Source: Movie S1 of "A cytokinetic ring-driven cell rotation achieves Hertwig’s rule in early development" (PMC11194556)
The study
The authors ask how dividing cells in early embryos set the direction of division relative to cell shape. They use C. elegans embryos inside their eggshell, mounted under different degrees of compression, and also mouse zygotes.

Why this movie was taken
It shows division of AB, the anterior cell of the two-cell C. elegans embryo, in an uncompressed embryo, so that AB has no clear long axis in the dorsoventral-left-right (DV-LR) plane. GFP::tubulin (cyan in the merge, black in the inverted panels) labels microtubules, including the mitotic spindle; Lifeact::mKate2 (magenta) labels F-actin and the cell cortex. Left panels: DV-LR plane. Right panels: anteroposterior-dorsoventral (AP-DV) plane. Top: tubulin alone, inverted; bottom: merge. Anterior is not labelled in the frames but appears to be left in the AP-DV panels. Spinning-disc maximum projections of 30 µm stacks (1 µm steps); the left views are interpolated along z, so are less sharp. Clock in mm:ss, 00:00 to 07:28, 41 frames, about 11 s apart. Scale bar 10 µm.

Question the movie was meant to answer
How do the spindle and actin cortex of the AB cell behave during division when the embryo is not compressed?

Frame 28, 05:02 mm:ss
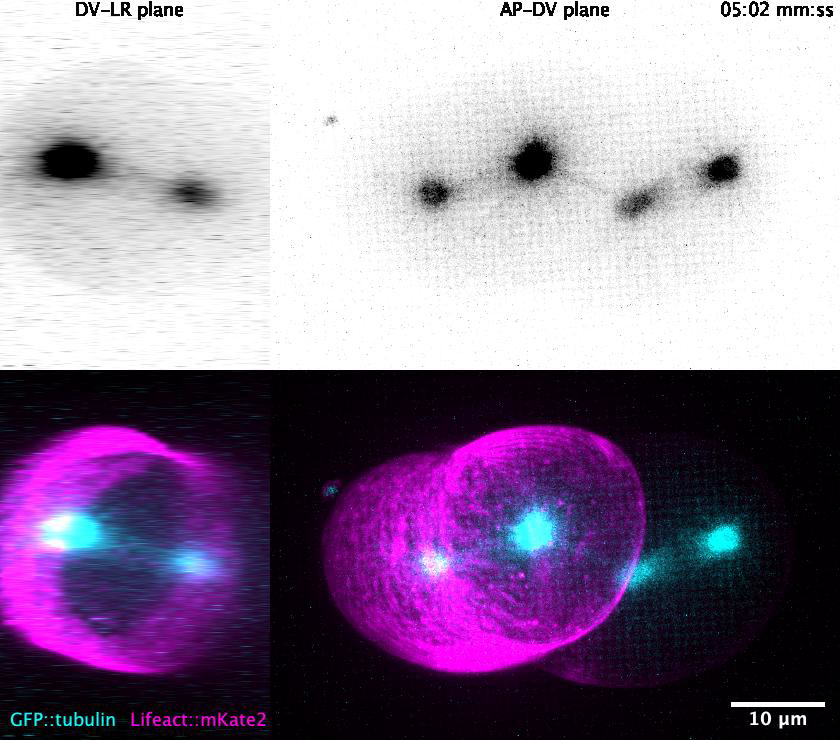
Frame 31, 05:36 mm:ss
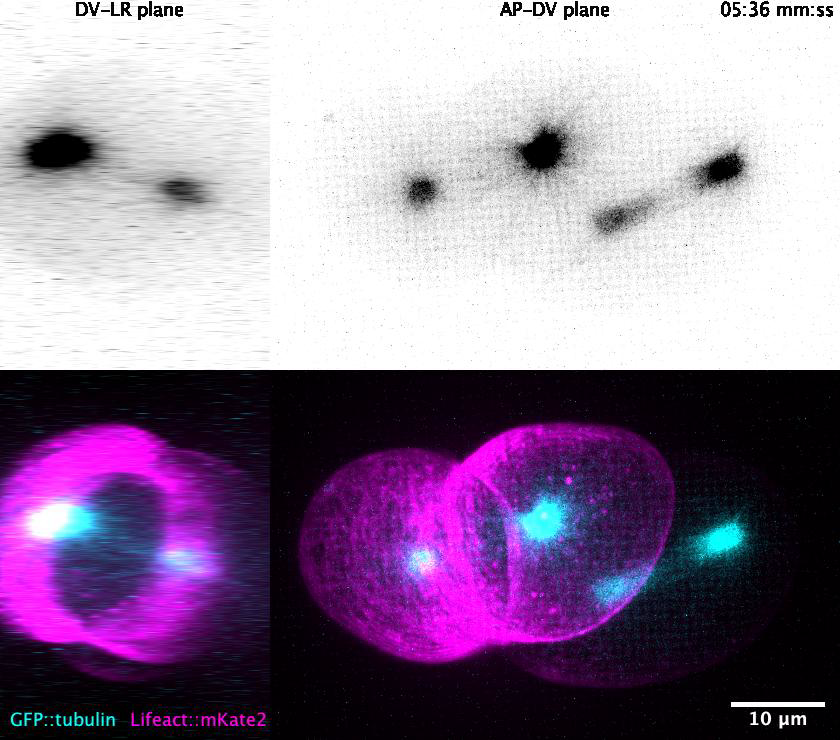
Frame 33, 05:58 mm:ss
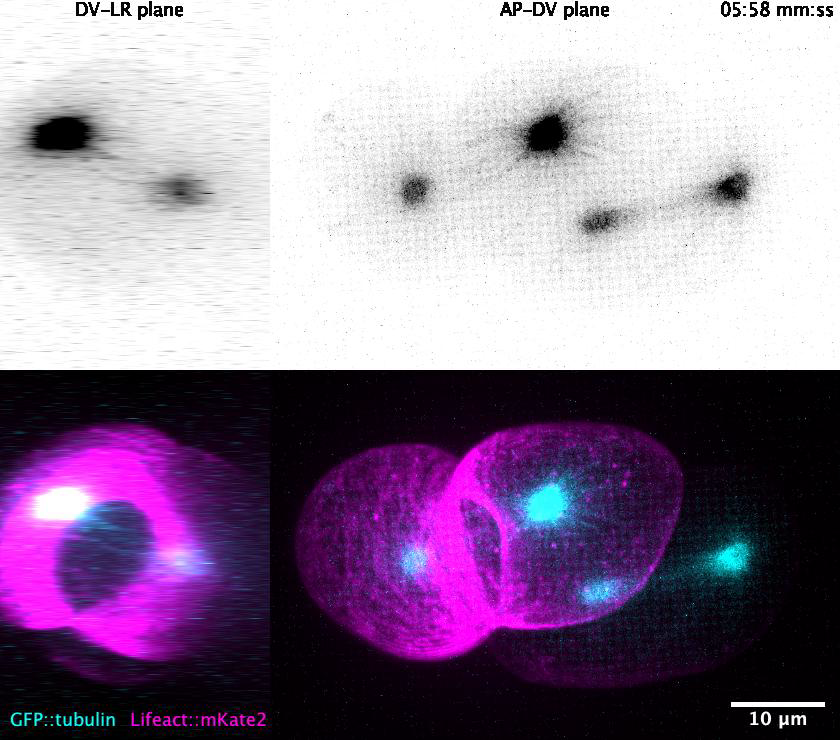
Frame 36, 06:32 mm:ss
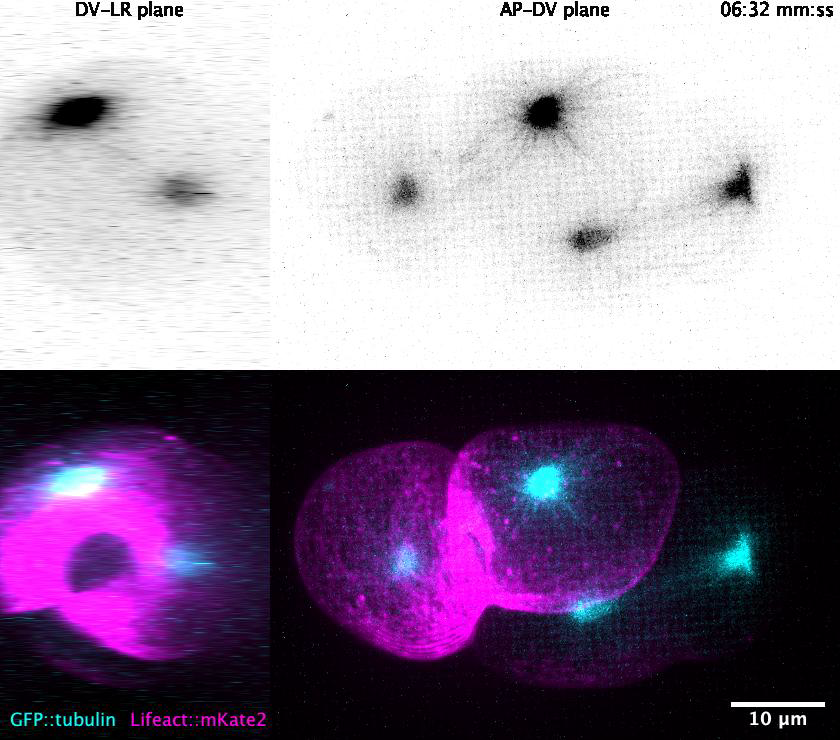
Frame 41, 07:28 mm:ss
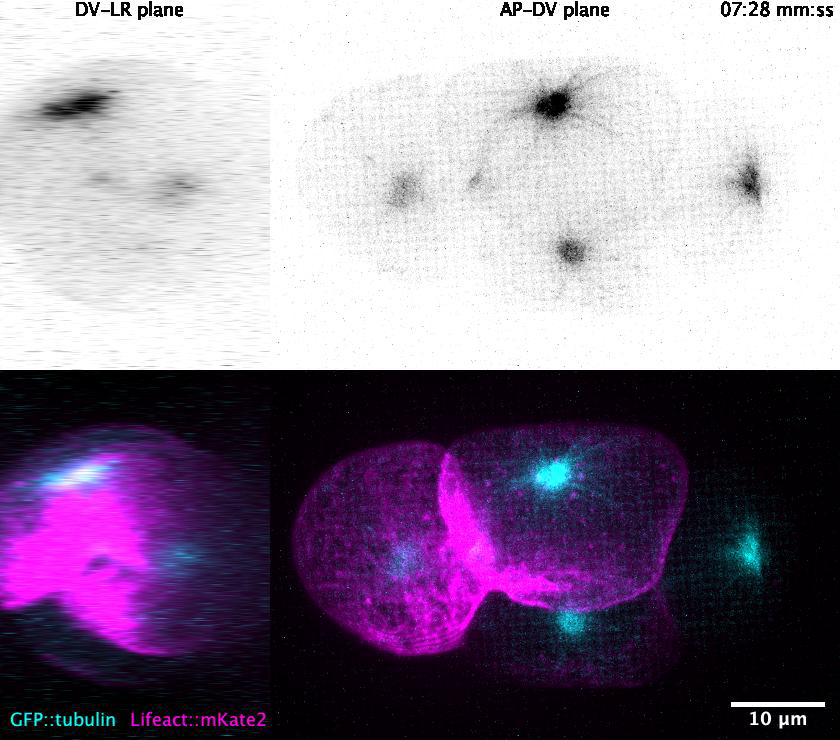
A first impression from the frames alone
AB's spindle midzone is bent: the midbody lies well off the pole-to-pole line. At 07:28 the midzone GFP::tubulin spot sits beside the remaining ring opening, not on the straight line between AB's poles. By eye it is displaced roughly 3-4 µm, toward the side facing P1, and the offset shows in both views. From 06:32 faint fibres already curve from the posterior centrosome to the ring. The ring advanced most from the opposite DV margin, so eccentric closure probably pushes the midzone sideways. If so, the pole-to-pole line and the line through the daughters' closing bridge no longer agree, and any division angle measured late depends on which is used. Alternatively, the poles may move by cortical pulling while the bridge stays anchored.

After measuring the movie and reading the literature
AB's spindle middle shifts to off-centre closing ring
In one worm embryo, the middle of the front cell's spindle stays in line with the two spindle poles until the division ring is nearly closed, then shifts about 4 micrometres sideways toward the off-centre closing point, which matches a behaviour already published for this cell.

When AB divides beside P1, its contractile ring closes off-centre. The question was whether AB's spindle midzone really leaves the line between its poles in this uncompressed embryo, and whether ring closure is why. Three tests the causal claim needs could not be run: a second embryo at this stage, a midzone marker, and a mechanical perturbation. One that could, frame-by-frame lockstep of ring and midzone, came out negative.

The displacement itself is clear in 1 of 1 division. A profile across mid-axis stays within about 0.4 µm of the pole line from frame 25 to 34 in both views and then departs. The tubulin focus lies 4.3 µm off the 3D line at frame 41, where the vertex angle is 136°, and stands 9-12 background SDs above its surroundings. P1's midzone, measured in the same way, stays straight through frame 37. A projection artefact would not spare the earlier frames and the neighbour.

Timing favours the ring. The projected ring margin reaches the midzone at frames 34-35, just when the midzone leaves the axis. It then advances 3.5 µm while the midzone moves 2.6 µm in the same direction, ending about 1.4 µm from the closing point. But their step-to-step changes do not correlate at two of three thresholds, and from frame 35 the midzone peak lies outside the projected opening. Membrane overlying a tilted ring may explain that, yet contact and pushing remain unseen. Pole movement also contributes: the posterior pole shifts about 5 µm in frames 28-36, setting up the mismatch. It does not suffice, because the midzone itself moves later. The reader's direction is half right: the DV part points toward EMS, a similar LR part does not.

Of five other movies opened, none reaches this stage with both views. S2 stops with an open ring and a straight midzone; the DV-LR movies stop early, and faint late values in S3 and S7 decide nothing.

The source paper's text and the figures viewed (1, 3, S1, S5, S6) do not show it. Its angles come from tracked poles and end at skew onset, before the bend.

The event is published. PMC6983721 states that AB's asymmetric furrow pushes the midzone against EMS, which engulfs the remnant. PMC10709429 shows that the eccentric closure needs P1 contact. What is left is a single-embryo time course with an unexplained left-right component: a small quantitative addition to known biology.

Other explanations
1) Pole movement with an anchored bridge as the sole cause, about 0.12 (contributory: nearly certain). For: posterior pole shift in f28-36; AB skew known (PMC7394549). Against: f34-41 midzone moves about 2.8 µm along the diagonal while the pole-line middle moves about 1 µm. 2) The focus is other tubulin, or only the brightest edge of a wider array that is thinning unevenly, about 0.07. For: no SPD-1 or AIR-2 marker; two fibre branches at f35-37; focus outside the projected opening. Against: continuous with the fibres, at 46-48% of the axis, and ends at the ring site. 3) Projection, interpolation or clipping artefact, about 0.01. Against: both views show it; the same measure gives about 0 in f25-34 and for P1 to f37.

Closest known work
Nearest: PMC6983721 (opened). Same cell and event: AB furrow asymmetry 21.6, midzone swept toward EMS during ingression, remnant invariably engulfed by EMS. Differs: AIR-2 midzone marker; no distance-from-axis time course in the passages read. PMC10709429 (opened): AB ring closure is eccentric, needs P1 contact, symmetric in isolated AB; one bead gave no significant rise, two beads did. No midzone read-out in the passages read. PMC7394549 (opened): AB skew of 37.5° and chiral flow; cites Singh and Pohl 2014 on asymmetric midbody positioning (not opened). PMC12013513: abstract only. Left as new: the 3D offset time course and its LR part, in one embryo.

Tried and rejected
My first draft said the focus and ring rim move in step by 23-27 px in f36-41. Withdrawn: the f40-41 edge values in a check were the script's starting point, not measured edges, and the redone test showed no positive step correlation at two of three thresholds. Ring centroids in a check for f25-30 merged with the outside background and are not used; those for f39-41 are minima, not centroids. Late S3 and S7 profiles rejected as too faint.

